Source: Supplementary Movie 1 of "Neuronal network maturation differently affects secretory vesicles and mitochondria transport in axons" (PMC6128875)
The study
The authors grow primary neurons from e17.5 rat embryos in a microfluidic device. Cortical neurons in one chamber and striatal neurons in another connect through microchannels and a middle synaptic chamber. They follow the network, and organelle transport in cortical axons, at set ages in culture (days in vitro, DIV).

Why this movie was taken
It is one of two example recordings of network activity at different culture ages; this one is at DIV 7. Striatal neurons express the calcium sensor GCaMP6f (brighter when calcium rises, used as a readout of neuronal activity). Activity is spontaneous; no stimulation is applied. Single panel, spinning-disk confocal, ×20 objective, acquired at 5 Hz for 30 s; playback is accelerated 4 times. The image is shown in false colour; the scale is not explained. The methods place these fields in the striatal chamber, though a figure legend says synaptic chamber. Clock in seconds at top right; scale bar 100 µm.

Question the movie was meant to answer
At this culture age, which cells show spontaneous calcium changes, how often, and how are the events in different cells related in time?

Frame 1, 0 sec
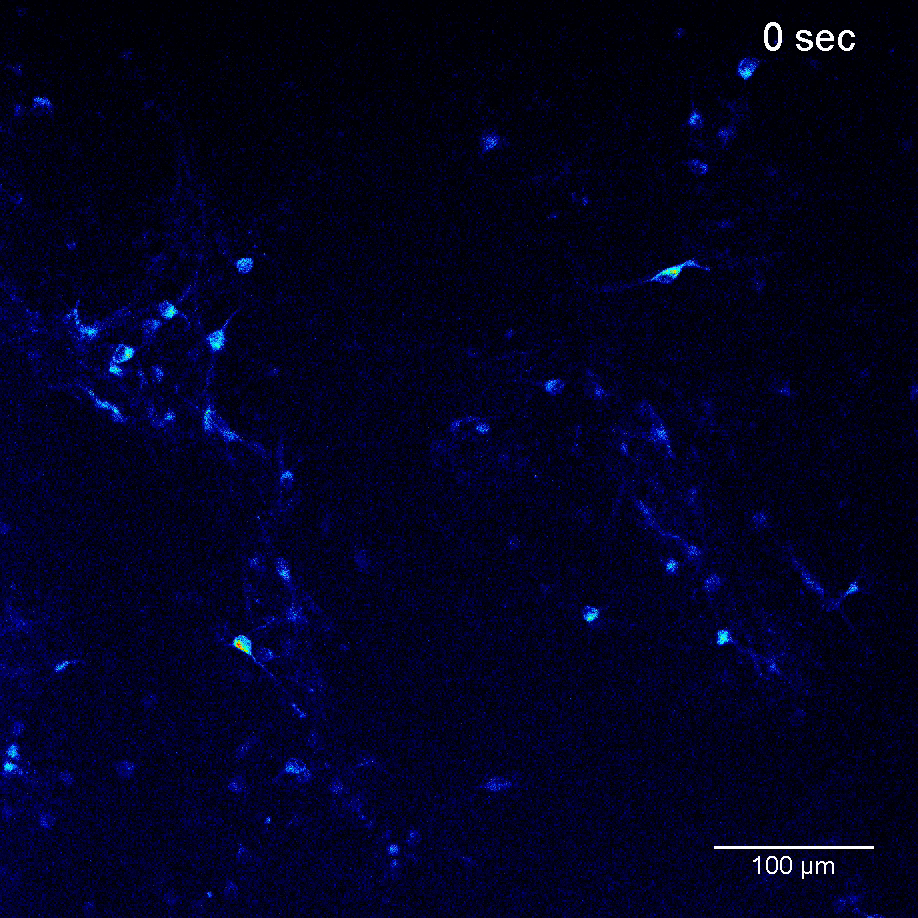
Young striatal neurons, a week in culture, are wiring themselves into a network, and in this first frame most sit at low GCaMP6f signal, consistent with resting calcium. Somata are scattered singly or gathered in loose clusters, and thin neurites, dim but traceable, run out of several of them and link neighbours into chains.

In striatal cultures generally, most neurons are GABAergic medium spiny cells, so excitation must come largely from the glutamatergic cortical axons that reach them through the microchannels; in immature neurons GABA itself can still depolarise. When a neuron fires, voltage-gated channels, together with NMDA receptors and internal stores, raise cytosolic calcium. GCaMP6f binds it and brightens within tens to hundreds of milliseconds, then fades over roughly a second or less as pumps and exchangers clear it. A long-lasting rise would therefore suggest burst firing or slow store release.

Two neurons stand out: a spindle-shaped cell with a process at each end, and a soma in the lower chain with a long neurite. One frame cannot tell whether they are mid-transient, hold high resting calcium, or simply express more sensor. The recording, without stimulation, will test which cells change, how often, and whether they do so together, as a synaptically coupled network might, or independently.

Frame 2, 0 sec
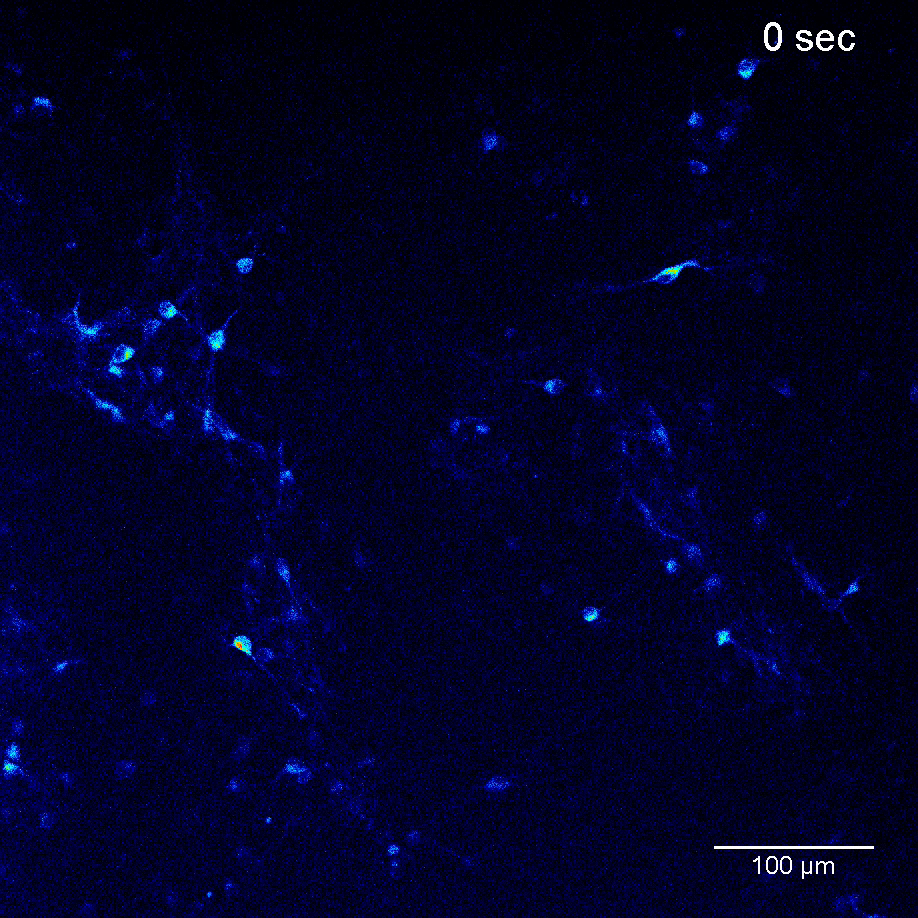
The network stays quiet over this interval, which is less than a second because the clock still reads 0. No striatal soma or neurite brightens or fades beyond frame-to-frame noise, so there is no sign of a synchronous burst.

The spindle-shaped cell and the soma in the lower chain keep nearly the same GCaMP6f signal. This weakens slightly the idea that they were caught on the fast decay of a single-spike transient, but so short a gap cannot separate a sustained calcium rise from high resting calcium or strong sensor expression.

In the lower-chain soma and one cell of the upper cluster, signal stays concentrated on one side around a dimmer region. GCaMP6f is usually kept out of the nucleus, so this probably shows sensor-filled cytoplasm around an off-centre nucleus rather than a local calcium hotspot.

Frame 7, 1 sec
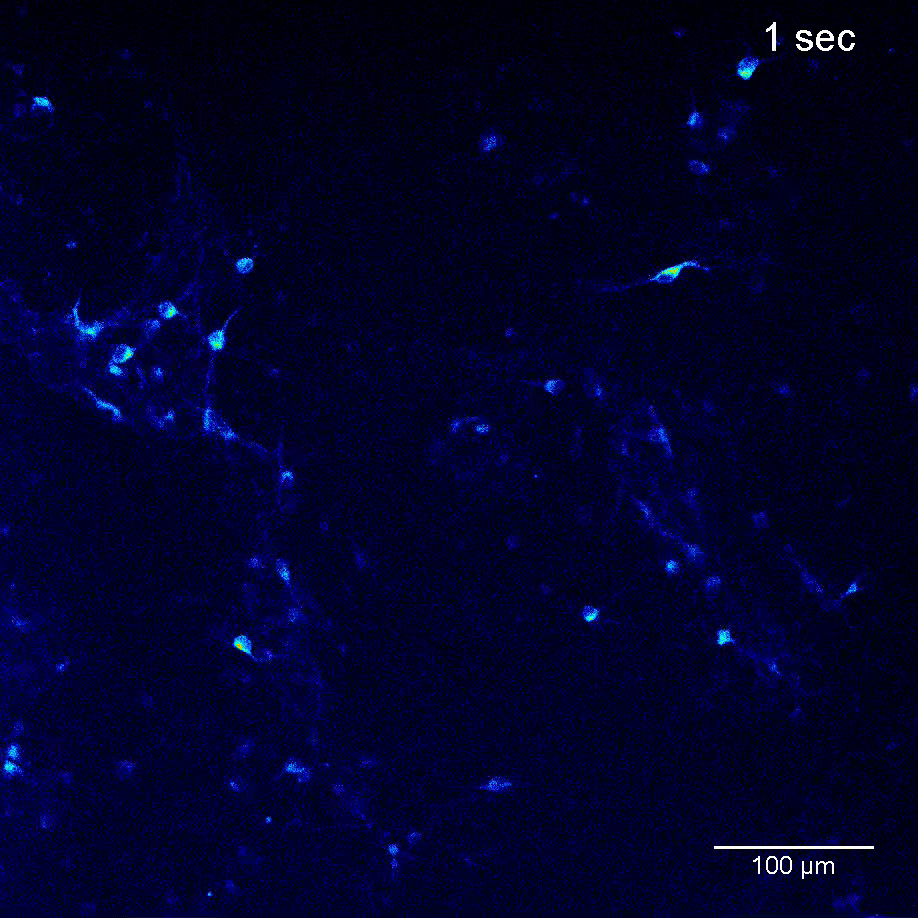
Two striatal neurons fire within this second, while most of the network stays quiet. An outlying neuron beyond the upper cluster and the round soma beyond the spindle-shaped neuron each brighten by about a third, and both rises are complete before 1 sec. They lie several hundred micrometres apart and the cells between them do not join, so this is local activity overlapping in time and not a network burst.

The lower-chain neuron is losing calcium. Its soma dims by about 15 percent and its long neurite by nearly half, as expected if a burst before the recording began is still being cleared. High sensor content alone would not fade this way.

The spindle-shaped neuron holds its signal. A single-spike GCaMP6f response would usually have faded by now, so high sensor content or a sustained calcium level is likelier there.

The thin neurites linking the upper cluster to the chain below it keep a steady, low signal. Contact between these cells is not accompanied by visible coordinated firing here, though about a second is too short to tell sparse synapses from a pause.

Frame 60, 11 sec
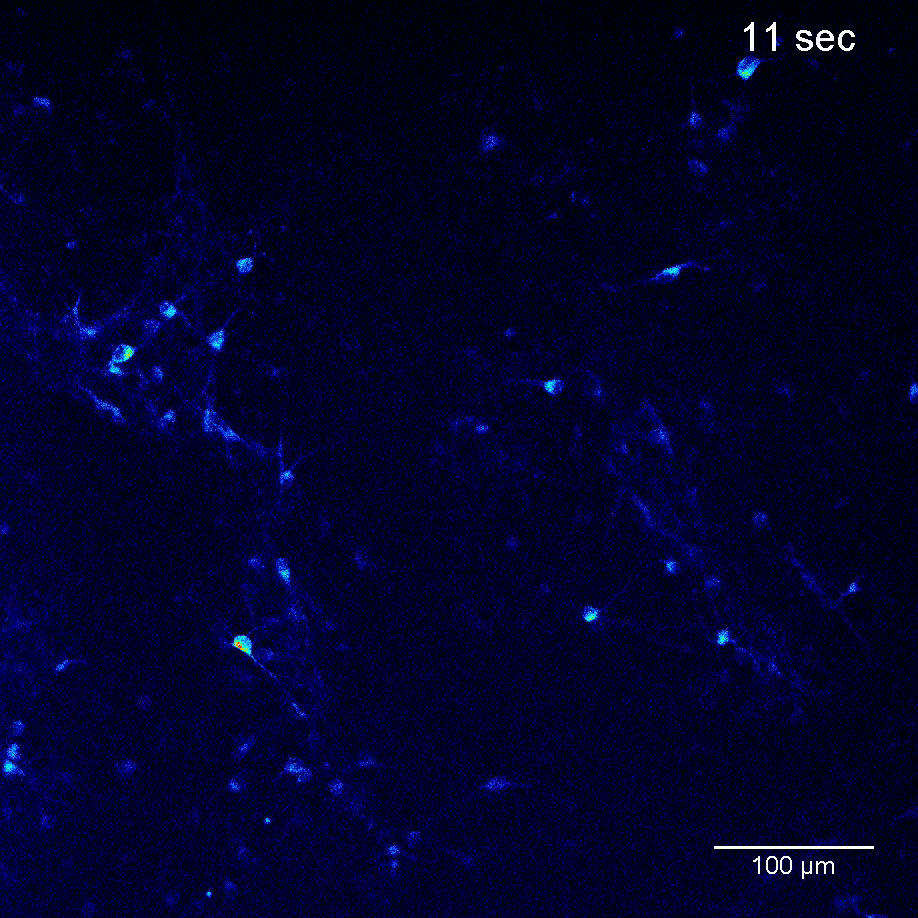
Several striatal neurons are now firing, each on its own schedule rather than as a network. A small neuron at the far right edge, dim at 1 sec, lights up from about 2 sec through its soma and processes, peaks near 3.4 sec and is back near baseline by about 10 sec. This outlasts a typical single-spike GCaMP6f response, so a burst of spikes, perhaps with store release, is more likely.

The lower-chain neuron fires far more often. Its soma and long neurite light up together at about 3.4, 6, 8.4, 9.4 and 11.5 sec, and the neurite loses most of its signal between well-spaced events while the soma is still clearing. Nearby somata do not join, which suggests intrinsic excitability or weak, local synaptic input rather than a shared drive.

The outlying neuron beyond the upper cluster fires again near 4 and 9 sec, and the soma beyond the spindle-shaped neuron near 5 and 7.5 sec. The spindle-shaped neuron itself rises to a peak near 2.6 sec, dims, recovers near 7 sec and dims again, so its calcium fluctuates and its brightness is not sensor content alone.

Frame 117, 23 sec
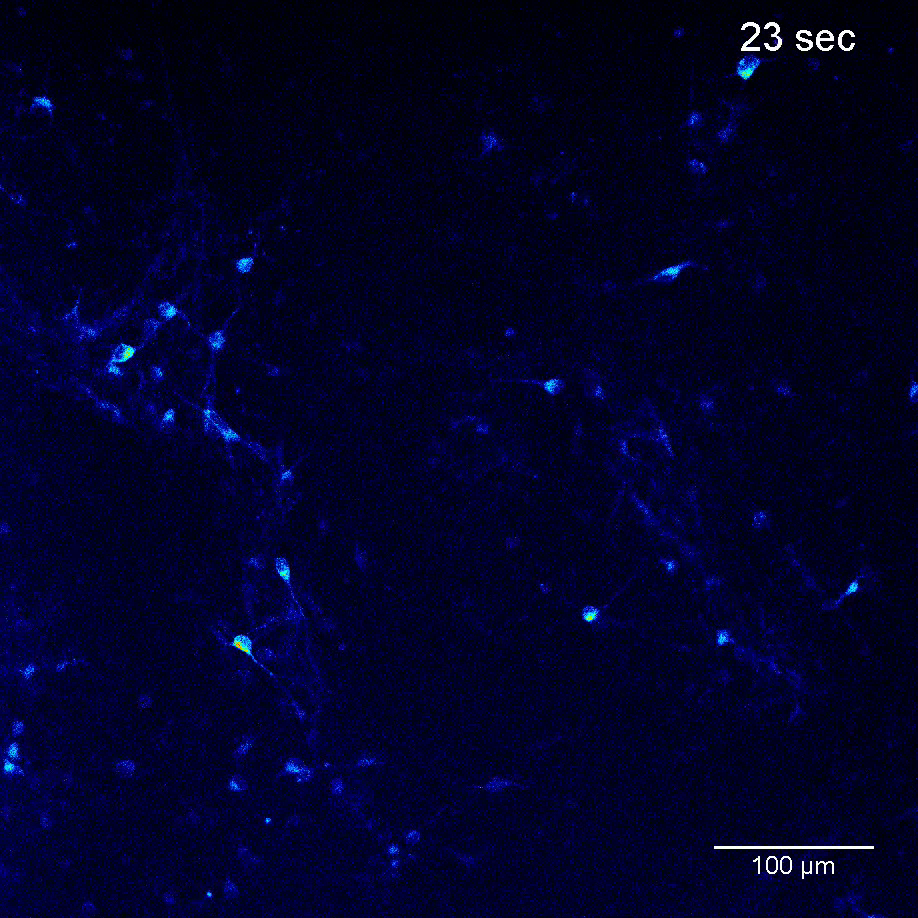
A small bipolar neuron near the right edge generates the strongest event of this interval. It is still dim at 17 sec, starts to rise before 18 sec, peaks near 19.6 sec through its soma and both processes, and has lost about three quarters of the rise by 23 sec. It is the cell that fired at about 2 sec, so its two events start roughly 16 seconds apart. The fast rise and slow decay again suggest a spike burst, with calcium entering soma and neurites together.

The lower-chain neuron keeps bursting: its neurite relights at about 12, 13.4, 16, 17, 20 and 22.8 sec. Its soma dims only partly between closely spaced bursts, so calcium summates there. The outlying neuron beyond the upper cluster and the soma beyond the spindle-shaped neuron each fire four or more times, and a small neuron near the left edge fires a slow event peaking near 15 to 16 sec and starts another near 22 sec. These cells do not fire together, so activity stays cell by cell.

The spindle-shaped neuron brightens around 14 sec and again from 17 to 21 sec, then subsides. A round soma between it and the bipolar neuron rises gradually around 15 to 17 sec and stays elevated. The timings differ and most neighbours stay flat, which fits chance overlap or weak local coupling.

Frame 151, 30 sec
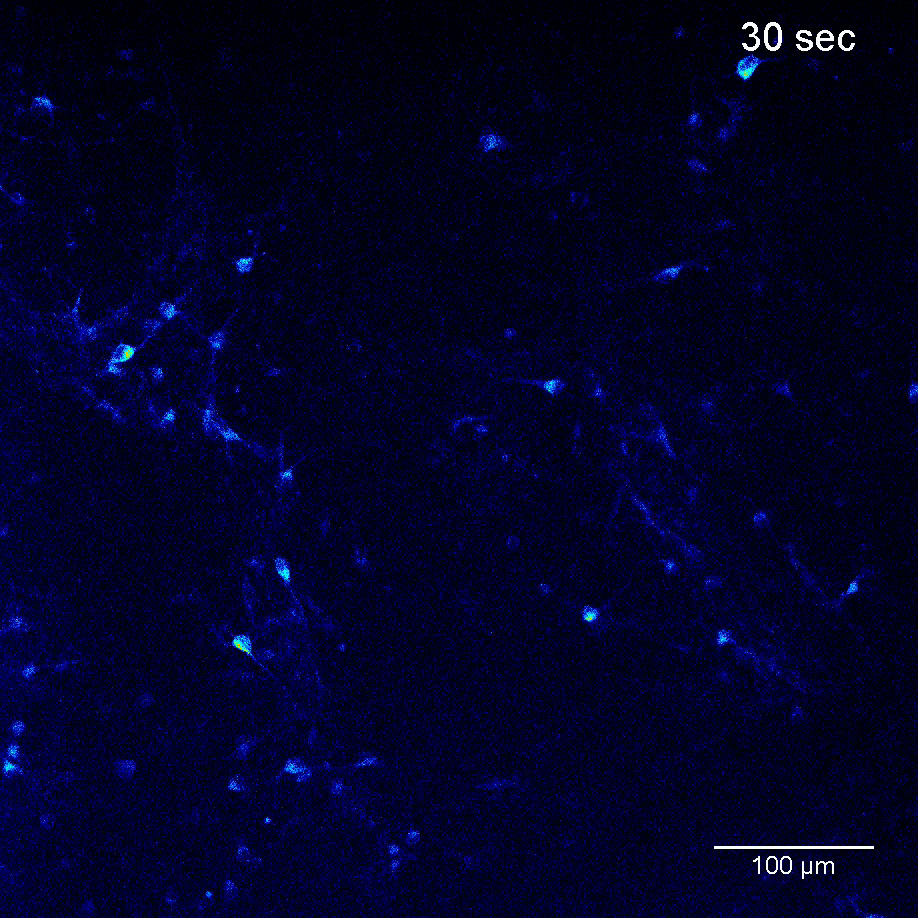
The lower-chain striatal neuron keeps firing while the network around it stays uncoordinated. Its soma and neurite rise again at 23.8 sec, clear by 27 sec, then light up twice in quick succession at 27.4 and 29 sec, with the soma only partly decayed by 30 sec. Rises within a few tenths of a second followed by slower decay fit recurrent spike bursts with calcium cleared between them. The tapered soma just above it does not follow this cycle. The bright upper-cluster cell rises slightly near 24 and 29 sec but not at 27 sec, too weakly and irregularly to show coupling, so the drive is probably intrinsic or private to that neuron.

The spindle-shaped neuron dims overall. The bipolar neuron near the right edge returns to low signal, then fires a clearly smaller event from about 28 sec. Near the same time a soma in the upper chain, the small left-edge neuron and the outlying neuron beyond the upper cluster also rise. Each already has its own rhythm and most cells stay flat, so this overlap is no network burst.

Over the 30 seconds a minority of neurons show calcium events at their own intervals and most stay without a clear transient. This suggests weak functional coupling at DIV 7, though rarer bursts, or single spikes too small to see, could be missed.

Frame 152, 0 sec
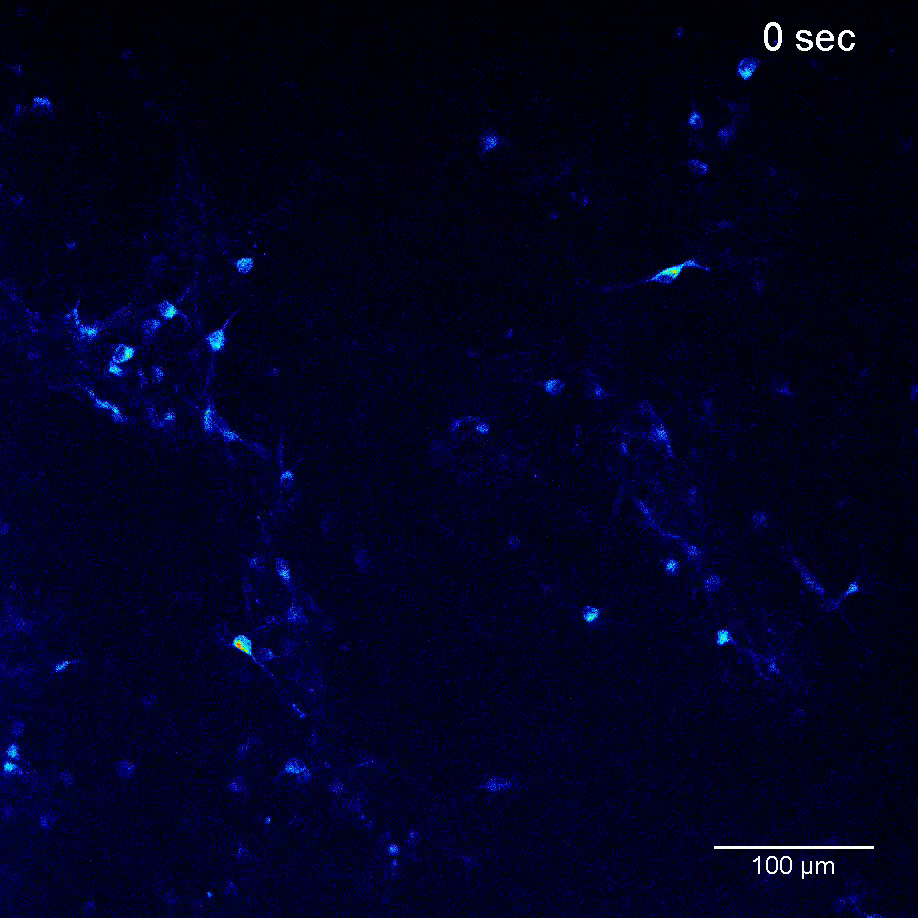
The network has not suddenly changed state here: the clock returns to 0, and the field matches the opening, with the spindle-shaped neuron and lower-chain soma bright again. The movie has restarted, so this jump is not a new calcium event and should not be counted as one.

It does let us compare the start of the recording with its end. The spindle-shaped neuron ends with about half its opening GCaMP6f signal, a net fall on top of its fluctuations. The bright upper-cluster cell and the tapered soma in the lower chain end brighter, while a tapered soma beside the upper cluster loses about half its signal in a smooth decline. Roughly a third of the labelled sites fall by more than a fifth and about a fifth rise by as much. Because cells shift in opposite directions, uniform bleaching cannot explain this; independent calcium drift probably contributes, although a small focus change could too. These slow baseline shifts are separate from the sharp transients and should not be counted with them.

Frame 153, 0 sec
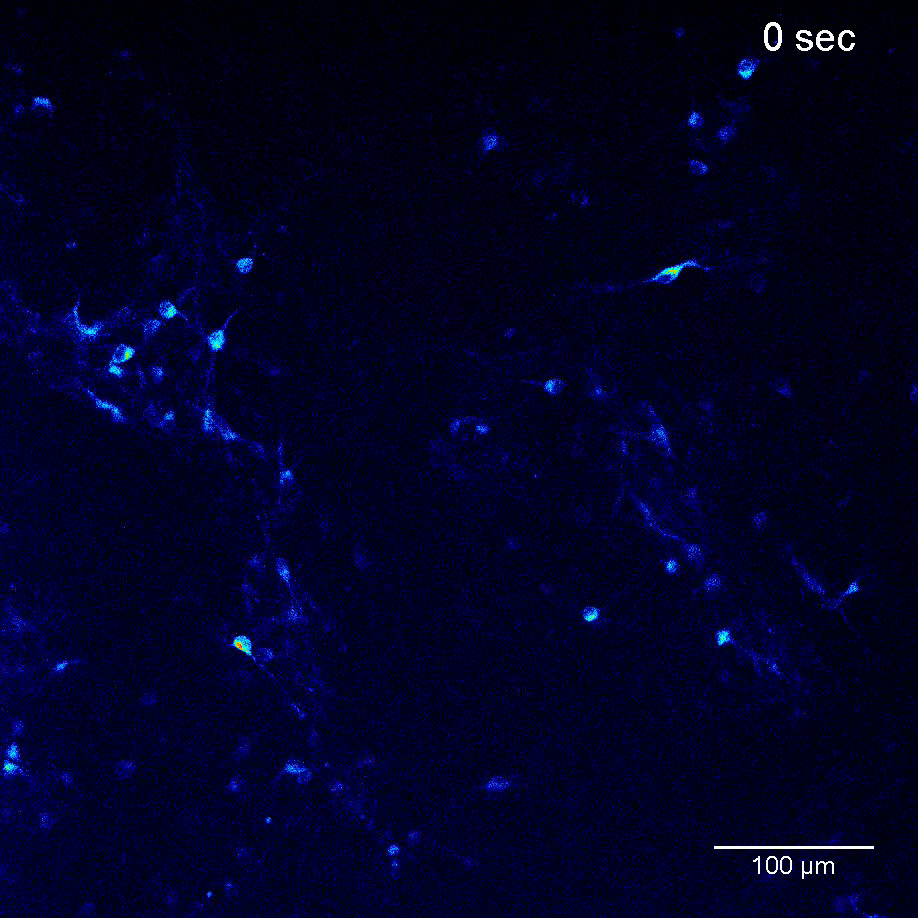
The striatal network stays quiet over this interval of less than a second: no neuron starts a clear calcium transient and no group brightens together. The lower-chain soma and the spindle-shaped neuron hold their high GCaMP6f signal, and the bipolar neuron near the right edge stays dim, as expected before its first burst.

Thin neurites around the upper cluster and along several chains are slightly easier to trace, but background grain also looks smoother across the field, so this is probably image quality rather than calcium entering many processes at once. The slightly stronger signal on one side of the bright upper-cluster cell is likewise too small to count as an event.

Because this repeats the opening of the recording, it is not independent evidence of quiet and should not be added to the event counts. The picture of sparse, uncoordinated activity at DIV 7 is unchanged.

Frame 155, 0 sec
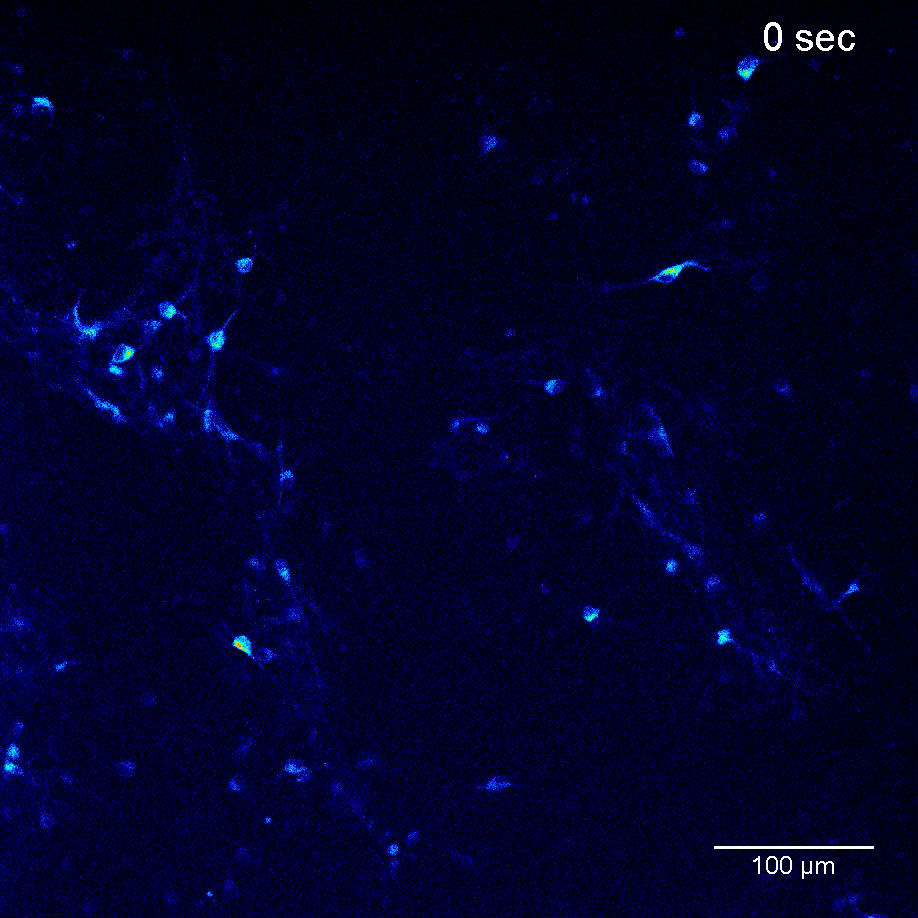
Two striatal neurons start calcium transients within this fraction of a second: the outlying neuron beyond the upper cluster brightens by about a third, and the round soma beyond the spindle-shaped neuron does nearly the same. Both are the opening events of the first pass. Neighbours in the clusters and chains do not brighten with them, the spindle-shaped neuron keeps its signal, and the bipolar neuron near the right edge remains low.

The lower-chain neuron is clearing calcium. The far part of its long neurite loses roughly a third of its signal while the soma drops by less than a tenth. A thin process is expected to clear calcium faster than a soma because it has more membrane per volume, and the same cell shows the same order after its later bursts, although a dim process also reaches noise sooner.

This is the replayed opening, so it adds no events and no independent quiet time. It leaves the evidence for weak coupling at DIV 7 unchanged.

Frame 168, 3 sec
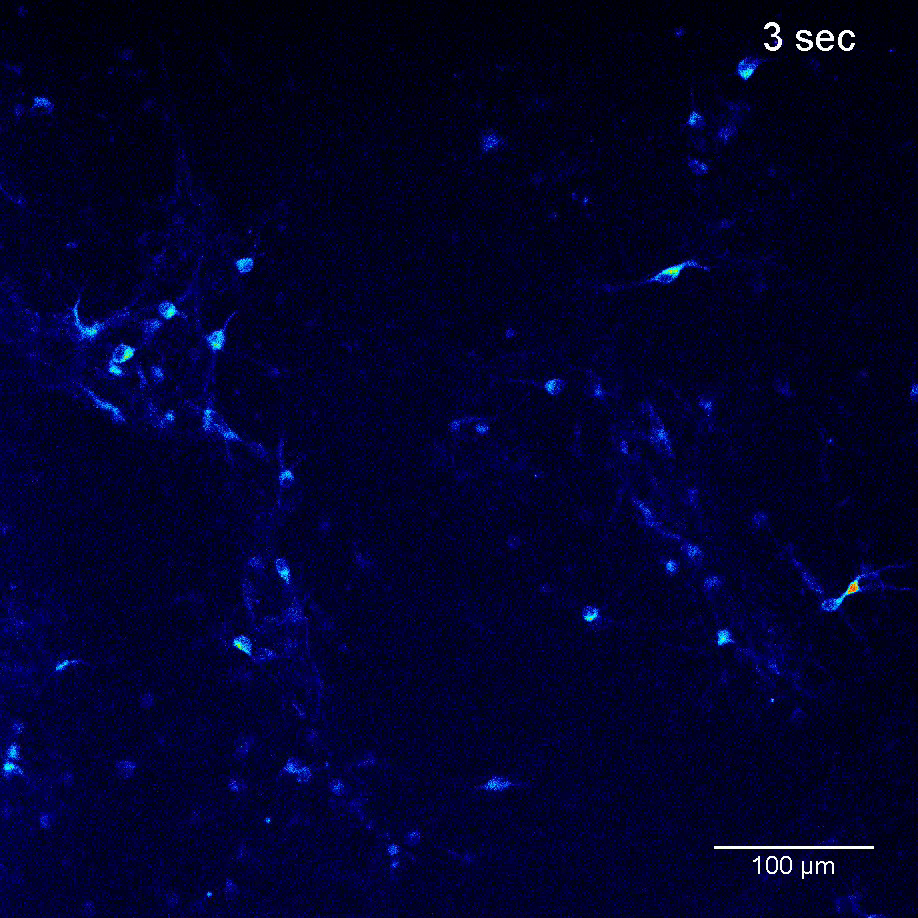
A striatal neuron near the right edge fires the largest event here. It is dim until 2 sec, lights up abruptly and climbs further to 3 sec. This quick onset followed by continued rise suggests that several spikes add calcium faster than pumps clear it, as in a burst, although store release could contribute. Its soma and fine processes brighten together at this sampling, as expected if back-propagating spikes open calcium channels along them. An isolated spot about 90 µm away brightens with it and is probably a varicosity on one of its neurites.

The process toward its neighbour ends in a rounded, dim-centred body that lights up in the same step. My "bipolar neuron" may therefore be two coupled cells, perhaps through gap junctions, or one cell with a swollen process or growth cone.

A soma in the chain below the upper cluster brightens modestly from about 1.4 sec, before the right-edge cell, while the lower-chain soma and the outlying neuron beyond the upper cluster lose signal. Other cells are therefore active too, but not in step with this burst. The match to the first pass confirms the replay: this is the same event, now timed more finely, and not a new one.

